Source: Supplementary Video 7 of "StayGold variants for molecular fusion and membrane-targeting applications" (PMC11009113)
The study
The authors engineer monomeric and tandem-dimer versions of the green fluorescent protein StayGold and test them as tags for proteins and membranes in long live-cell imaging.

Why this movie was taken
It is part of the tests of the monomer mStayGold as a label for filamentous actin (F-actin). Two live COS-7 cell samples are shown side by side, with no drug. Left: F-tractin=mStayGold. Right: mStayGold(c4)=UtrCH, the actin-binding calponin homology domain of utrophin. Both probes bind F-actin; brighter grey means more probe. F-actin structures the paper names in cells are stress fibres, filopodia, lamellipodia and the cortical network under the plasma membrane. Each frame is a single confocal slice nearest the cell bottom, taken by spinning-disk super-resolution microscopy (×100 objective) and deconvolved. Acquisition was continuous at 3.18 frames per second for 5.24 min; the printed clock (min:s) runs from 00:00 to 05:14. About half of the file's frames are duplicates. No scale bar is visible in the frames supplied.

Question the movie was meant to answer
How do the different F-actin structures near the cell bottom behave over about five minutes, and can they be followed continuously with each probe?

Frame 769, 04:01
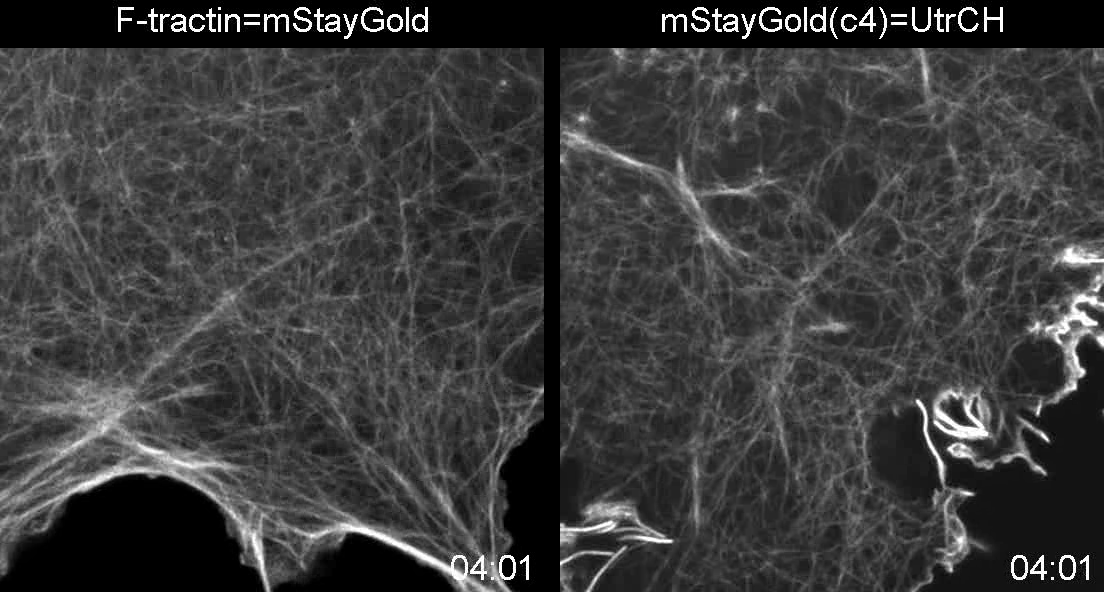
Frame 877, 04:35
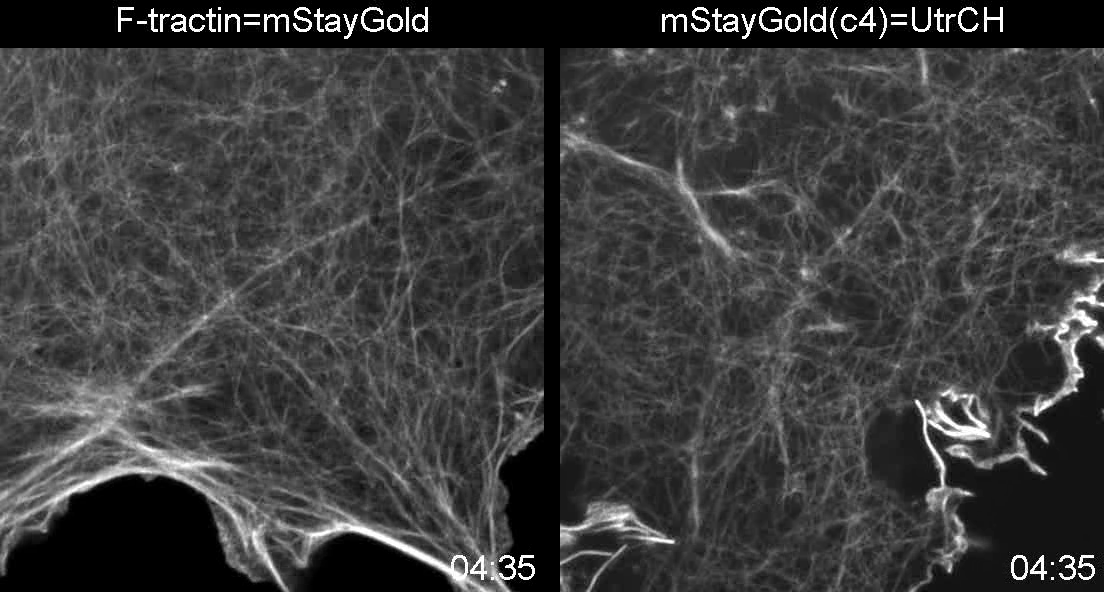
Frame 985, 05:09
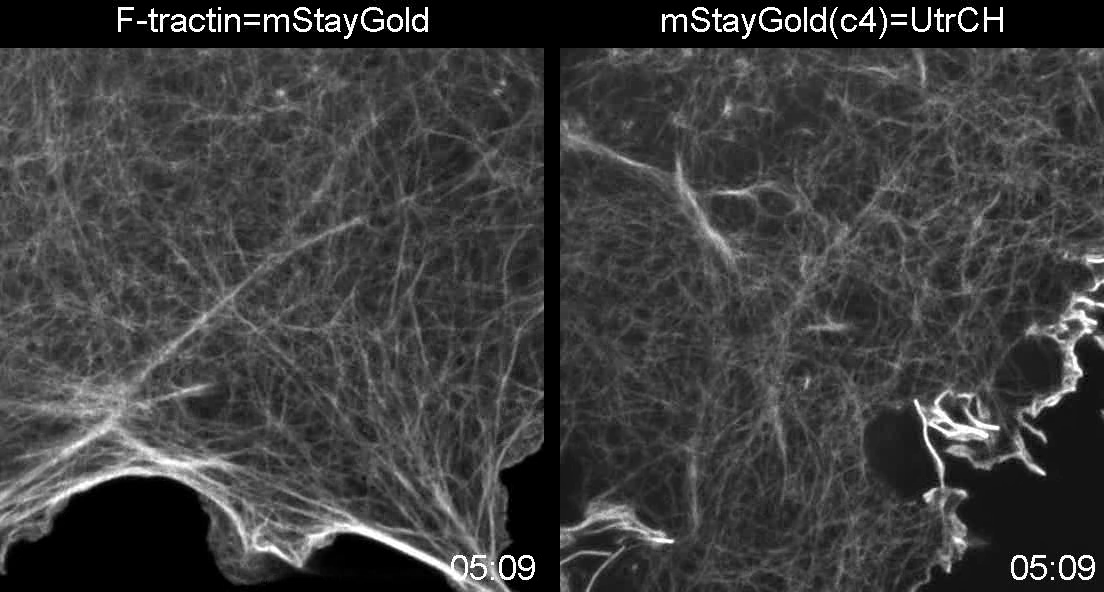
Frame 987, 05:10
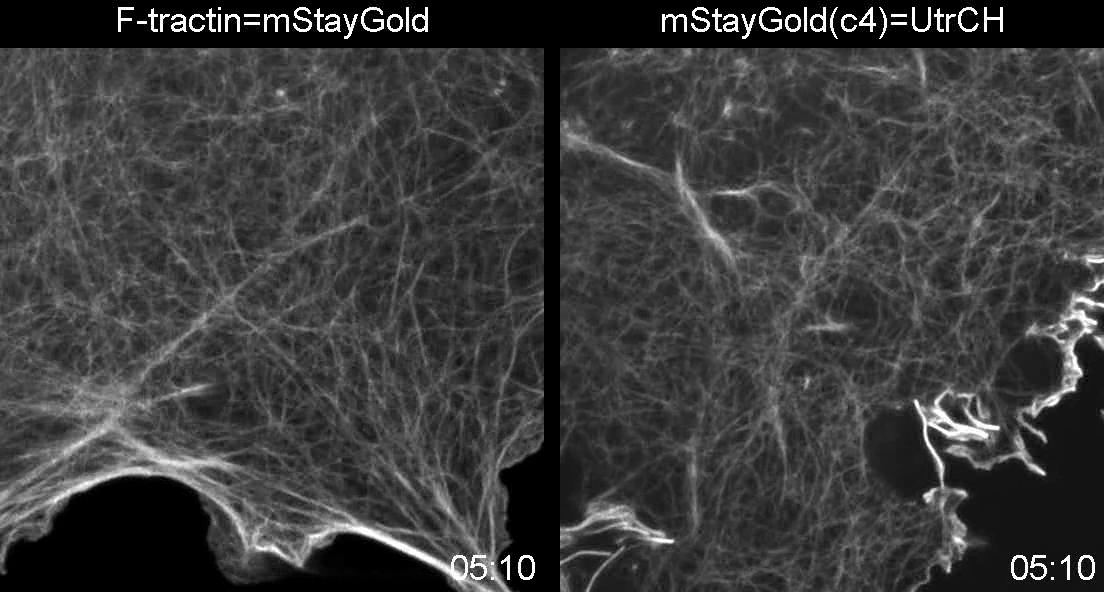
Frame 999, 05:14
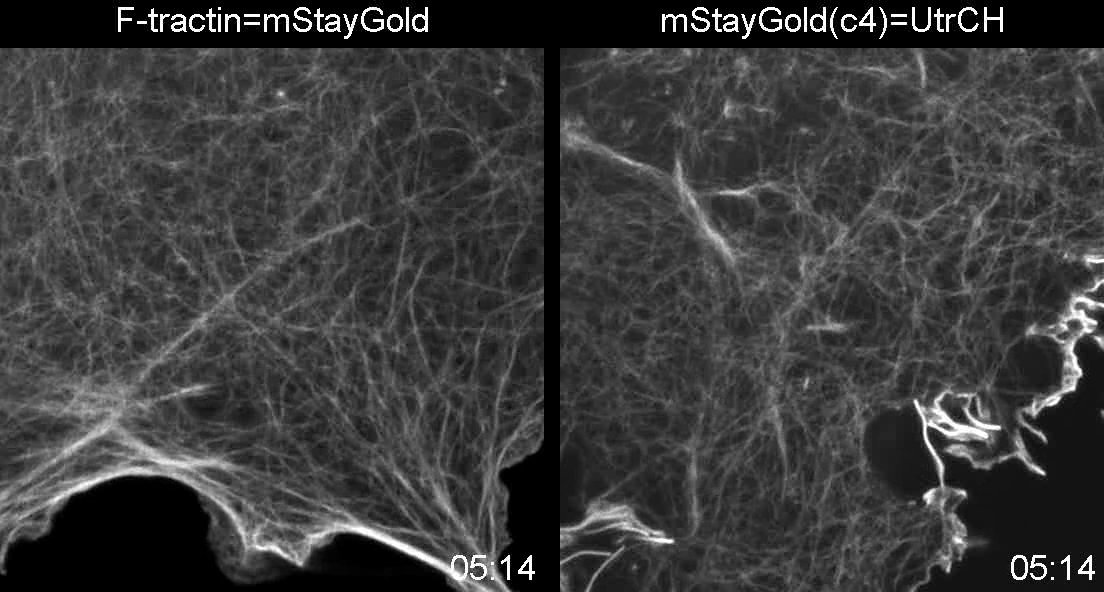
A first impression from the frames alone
A long spike leans, kinks at its base and collapses as a sheet advances beside it. Seen: the spike points straight outward until about 04:11, leans by 04:20-04:29, is sharply bent near its base by 04:38-04:47, loses its outer part in the slice, and is a short zigzag by 05:04-05:09, while the sheet on the large arc's side expands. Inference: loss of a tip attachment followed by buckling, lateral push by the lamellipodium, or retraction with folding of the bundle into the cortex. A kink suggests bending under compression more than simple depolymerisation from the tip.

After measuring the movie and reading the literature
An actin spike bends and swings sideways
In one cell, a stiff actin spike at the edge tilted, bent sharply near its base and swung sideways beside a growing membrane sheet while its outer part dimmed and blurred, much as other labs have described for spikes whose outer part is not stuck to the surface.

Three things could not be tested: whether the tip was attached, whether the arm lifted, and what force bent it. The movie has no adhesion marker and no z-stack, and the tip is outside the picture from about 01:20. The account below concerns one spike in one cell.

The F-tractin cell has a bright actin spike where two marginal arcs meet. The first reader saw it lean, kink and collapse beside an expanding sheet. The bend is real; the timing and the word "collapse" need correction. The final lean starts at 206 s at 0.4° per second and speeds up at 270 s to 1.0° per second, reaching 51° at 296 s. The spike was thus already 19° off at 04:12. An S-shaped bend forms near the base in the fast phase. Drift of at most one pixel and steady interior brightness rule out a stage or global focus fault.

In four of four time windows from 208 to 296 s, the outer shaft turns about a point in the bend region rather than about its far end, although that point shifts by about 15 pixels. If the shaft continues straight, its tip swept sideways. At the end the arm dims and broadens, and a faint streak turns nearly parallel to the edge. It is only 1-3 grey levels, though nearby background reads zero by then. I infer that the arm folded out of the slice rather than dissolved.

The right-hand sheet speeds up at about 197 s, just before the lean. The left-hand sheet is still retracting then and turns only at 232-242 s. It did not start the final lean but precedes the fast swing by about 30 s. That is order, not cause. Against any simple rule, the spike had already leaned to 8° and recovered by 170-198 s, and around 160-179 s the left sheet edged forward while the lean was falling. Tip release, compression and twist remain open.

One neighbouring spike in the same cell, already bent at frame 1, swings its arm about its bend and merges with the margin by about 126 s. Video 8 shows no free spike, so it offers no test.

The source paper says only that filopodia and lamellipodia were constantly moving; Supplementary Figs. 17 and 18 and Extended Data Fig. 8 do not show the event. The nearest known work, PMC4167701, describes non-adherent outer sections of filopodia that bend, move sideways and are recycled. What is left as new is a measured time order in one COS-7 spike, with no new mechanism.

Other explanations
The percentages overlap, as several may act together; none was tested by perturbation.
1. Left sheet pushes it over. As starter of the final lean: unlikely (about 10%); at 206 s the left edge is still retracting, and turns only at 232-242 s. In an earlier period (about 160-179 s) the left sheet's lower edge advanced (561 to 567) while the lean fell from 4° to 1°, so advance does not always go with lean. As helper after 270 s: about 35%.
2. Right-hand sheet pulls it. Its growth steepens at 196-199 s, just before the lean, and the lean is towards it. About 30% as a contributor; 1 event, and the sheet blurs.
3. A tip attachment is lost at about 270 s. The sudden speed-up and the sharp shaft before it allow this (about 35%). Against: the pivot was already inside the frame from 208 s.
4. Axial compression, inward flow or twist buckles the shaft. The S-bend allows it; the shaft kymograph gives only a weak hint of inward texture. About 25%, untested.
5. Shortening from the tip alone: below 5%; the shaft stays bright to the border while rotating.
6. Drift or global defocus: excluded. Local focus loss is likely and explains the apparent loss of the outer part.

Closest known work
Nearest, opened in passages: PMC4167701. In REF52 and HFF fibroblasts, non-adherent distal filopodium sections bend, fracture, move laterally or are recycled; its Fig. S4 legend marks the distal section bending at the distal tip of the adhesion. Same: bend between an inner held part and an outer part, beside a sheet. Differs: adhesions seen there, not here; here COS-7 actin at about 3 frames per second and the order of lean and sheets for 1 spike. It credits fish fibroblasts to Nemethova 2008, which I could not open.
PMC8960877 (opened, passages): filopodia sweep, bend and buckle; twist mechanism. Same shapes; no neighbouring sheet in the passages read.
PMC7296148 (opened, passages): actin bundles tilt, drift, fuse, buckle and re-embed in fibroblasts.
PMC2910478 (opened, passages): lateral filopodia move along the edge or toward the cell body; cites their part in arc assembly.
Left as new: only the measured time order in one COS-7 spike.

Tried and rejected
Drift, duplicate frames and global focus as the cause. A fixed far tip on a straight shaft, by pivot fits. Left sheet as trigger of the final lean, by timing. One constant base pivot: not supported, it shifts within y 538-554. Root angle as a kink clock: trace switched strands. Inward flow along the shaft: too weak to measure. Repeat in Video 8: no free spike in view.

